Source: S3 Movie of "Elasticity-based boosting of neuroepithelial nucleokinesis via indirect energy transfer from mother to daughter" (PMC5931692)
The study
Neural progenitor cells span the developing cerebral wall, divide at its apical surface, and move their nuclei with the cell cycle. The authors use live imaging of cultured cerebral walls, mechanical tests and simulations to ask how these movements are coordinated between neighbouring cells.

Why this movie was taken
It is one of a pair testing whether direct pushing by neighbouring G2- or M-phase cell bodies matters for daughter nuclei. This is the case chosen because the daughters had no direct soma-soma contact with other G2/M cells. Untreated E13 cerebral wall from H2B-mCherry and Lyn-Venus double-transgenic mice, viewed en face in one horizontal optical section 5 µm from the apical surface. Magenta: nuclei/chromosomes (H2B-mCherry); grey: plasma membranes (Lyn-Venus). Small meshes are apical processes; larger profiles are cell bodies. Cyan arrowheads mark the daughter cells. Single panel, five frames, printed clock from -10 to 30 min; no scale bar seen in the supplied frames.

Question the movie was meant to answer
Without such contact, do the daughter nuclei stay in this plane or leave it, and when?

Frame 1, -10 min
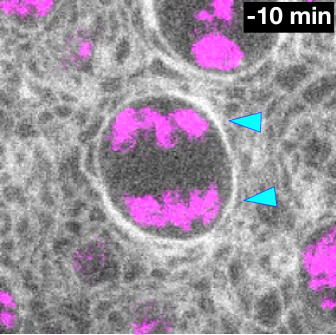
A neural progenitor is in anaphase just beneath the ventricular (apical) surface of the cerebral wall, the place where these elongated cells divide. Its H2B-mCherry-labelled chromatids have separated into two ragged, still-condensed plates near opposite ends of a rounded soma. The Lyn-Venus membrane shows no clear cleavage furrow, so both daughter chromosome sets still share one cell outline. The plates separate within the plane of the section, so both prospective daughters can be followed at the same depth.

The small membrane meshes around the soma are slender apical processes of progenitors whose nuclei lie deeper. In this tissue, nuclei generally move apically in G2, divide at the surface, then return basally in G1, making room for the next arrivals. That return could be driven by the cell's own motors, by pushing from incoming somata, or by elastic recoil of apical processes squeezed aside by the rounded cell.

This case tests whether direct pushing is needed. Other large, chromatin-containing somata lie nearby, but a band of fine processes separates the closest from the dividing cell, consistent with no soma-soma contact in this plane. The membranes curving around the soma suggest that the processes are displaced, though one frame cannot reveal stored force.

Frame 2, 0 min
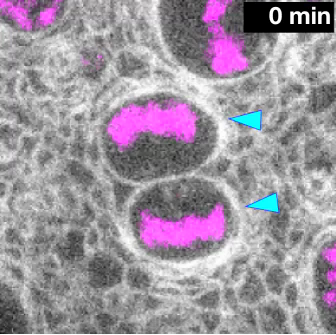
The progenitor has cleaved into two daughters within ten minutes. A continuous Lyn-Venus-labelled boundary now runs between the chromosome sets, so an actomyosin ring has presumably constricted across the soma at this depth. In mouse neural stem cells the furrow closes from the basal side toward the apical surface, leaving a bridge at the apical membrane (PMC9603694), so a bridge may persist nearer the ventricle, outside this plane. The H2B-mCherry masses have become compact, smoother bars at the far sides of the daughters, as in telophase, and show no sign yet of expanding into interphase nuclei.

Both chromosome sets still cross the plane 5 µm from the surface, so neither has left at cytokinesis, although one section cannot exclude a small basal shift. Small membrane profiles, probably neighbouring apical processes, occupy the notches beside the new boundary, filling space as the mother's outline pinches in. The nearest large soma, whose bar-like chromatin suggests mitosis, remains separated from the closer daughter by a membrane-rich band at least five times as wide as the boundary the sisters share, so the no-contact condition holds in this section.

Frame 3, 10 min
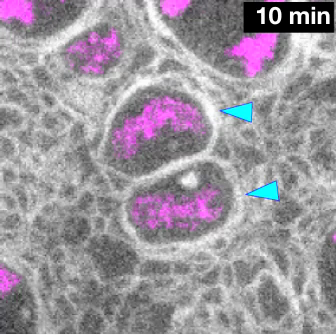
The daughters are leaving mitosis but have not left the apical plane. Their H2B-mCherry bars have become about a third dimmer and mottled, while condensed chromatin in the neighbouring mitotic soma stays as bright as before. That makes bleaching an unlikely cause and fits chromosome decondensation, presumably as nuclear envelopes re-form, though a small depth shift could add to the dimming. The cell outlines are only about a tenth smaller than at cytokinesis, so the somata still fill this depth.

The boundary between the sisters is thicker in Lyn-Venus, as expected of two apposed membranes. One daughter also holds a compact Lyn-Venus-rich spot between its chromatin and that boundary, perhaps clustered endosomal or Golgi membrane, or an infolding of the surface.

The mitotic neighbour has also advanced: its chromatin now lies in two well-separated masses with clear cytoplasm between them, probably anaphase, though part of the cell lies outside the field. Near the same daughter, a small speckled nuclear profile has enlarged, so another neighbour's nucleus is entering this depth, probably a G2 nucleus moving apically. Membrane-rich tissue still separates both from the daughter, so direct contact is not evident here.

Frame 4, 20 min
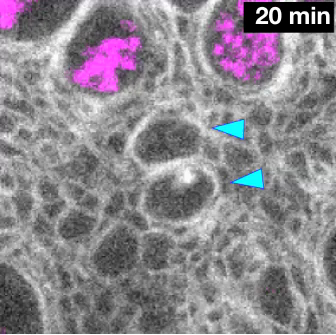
Both daughter nuclei have left this plane, between 10 and 20 min after cytokinesis. Neither daughter outline now contains H2B-mCherry, while neighbouring chromatin stays bright at this depth, so bleaching or a general focus loss is unlikely. With only 5 µm of tissue on the apical side, the nuclei almost certainly moved basally. The Lyn-Venus outlines have shrunk to about 40% and 50% of their areas at 10 min, as expected if the somata followed and left thinner apical portions here; the daughter nearer the incoming neighbour shrank more. The sisters remain apposed, and the Lyn-Venus-rich spot stays beside their boundary, so it did not leave with the nucleus.

The neighbour whose nucleus was entering now has a large soma with dense, clumped chromatin, supporting its reading as a G2 cell that has since entered mitosis. Where the other, anaphase-like neighbour lay, there is now a smaller soma with dimmer, mottled chromatin, probably one of its daughters, although a newly arrived prophase cell could look similar. Membrane-rich processes separate both from the nearer marked daughter. Departure therefore occurred without visible soma contact in this section. Fine processes now occupy the vacated space, compatible with their recoil squeezing the daughters basally, but motor-driven movement would look similar.

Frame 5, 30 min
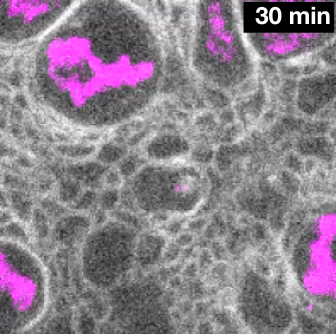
Both daughter nuclei stay out of this plane, so the departure was sustained. The daughter nearer the mitotic neighbour has narrowed to roughly 40% of its 20-min area, while its sister keeps about 80% or more, so their somata or apical portions thin at different rates. A few H2B-mCherry specks beside a diffuse membrane-rich patch in the larger profile are too small to indicate a returning nucleus.

The neighbour has enlarged by more than half, and its chromatin is now a thick, bent mass with a gap, consistent with prometaphase. Flattened process profiles still separate it from the nearer daughter, probably compressed by its rounding. The smaller neighbouring soma with mottled chromatin has become a narrow profile with less H2B-mCherry, as expected if it is itself a daughter now leaving this depth. Condensed chromatin is again in view in two large somata at the edges of the field, but both places held such somata earlier, so they are probably not new arrivals. The local exchange is therefore best seen in the one neighbour that rounds up for mitosis as these daughters withdraw.

Direct soma pushing therefore seems unnecessary for exit from this plane, although contact deeper down cannot be excluded. Squeezing by displaced processes remains plausible, as does motor-driven movement; this case does not distinguish them.

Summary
Neural progenitors in the E13 cerebral wall span its thickness, divide at the apical surface and share that crowded zone by moving their somata in and out of it. At -10 min the marked progenitor is in anaphase, with two condensed chromosome sets in one rounded soma. By 0 min a membrane boundary separates the daughters, so cleavage at this depth occurred within the preceding interval. At 10 min both nuclei are still in this plane, with H2B-mCherry dimmer and mottled as chromatin decondenses and outlines only about a tenth smaller. By 20 min both nuclei have gone, presumably basally, and the outlines have shrunk to about 40% and 50% of their 10-min areas. At 30 min the nuclei remain absent; the nearer daughter has thinned again to about 40% of its 20-min area, its sister only slightly. Small membrane profiles, probably apical processes, fill the vacated space. Meanwhile one neighbour's nucleus arrives by 10 min, condenses by 20 min and resembles prometaphase at 30 min. Another neighbour, mitotic from the start, looks like anaphase at 10 min and is followed by a smaller, fading soma, probably its daughter. Entry and exit thus overlap in time.

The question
Both daughter nuclei leave the plane, between clock 10 and 20 min. The 10-min frame shows both present, the 20-min frame shows both absent while neighbouring chromatin remains visible, and the 30-min frame shows no return. The movie answers whether and when clearly, for this one pair and within its 10-min sampling. In the companion movie of daughters touching G2/M somata, both nuclei are still in plane at 20 min and one remains at 30 min, so lack of contact did not delay this pair, though two cases cannot give a rate. Whether contact is dispensable is answered in this section only: the membrane-rich tissue between daughters and G2/M-like somata is several times wider than a true soma-soma boundary, but deeper contact cannot be seen. Basal direction is inferred. This movie does not resolve elastic squeezing from the cells' own motors. In another movie of the study, daughters keep large profiles in the plane for 80 min after the surrounding process-rich space is laser-ablated, while control profiles shrink; later work cites the study for elastic energy stored around the M-phase cell being returned to its daughters (PMC11659106).

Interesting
1. One daughter holds a compact Lyn-Venus-rich structure near the sister boundary at 10 and 20 min, with only a faint trace in its sister. At 30 min a dimmer, diffuse patch lies in the cell and a bright patch on the boundary, so the structure has dispersed, moved or fused with the membrane. It could be recycling endosome, inherited ciliary membrane or bridge remnant. The asymmetry is clear in this plane, its identity is unknown. Z-stacks with Rab11, Arl13b and Cep55 markers would help.

2. The sisters thin unequally: by 30 min the one nearer the mitotic neighbour is much smaller. That neighbour's rounding might compress it through the intervening processes, or the sisters might differ in fate or withdrawal speed. Confidence is moderate, because a tilted section could contribute. Three-dimensional tracking with fate reporters, and ablation of rounding neighbours, would separate these.

3. A neighbour's nucleus condenses within about 10 min of becoming prominent here. Arrival may be coupled to mitotic entry, or simply coincide with it. The sequence is fairly secure, the coupling speculative. Delaying apical migration, for example by perturbing dynein, while imaging a cell-cycle reporter would test it.

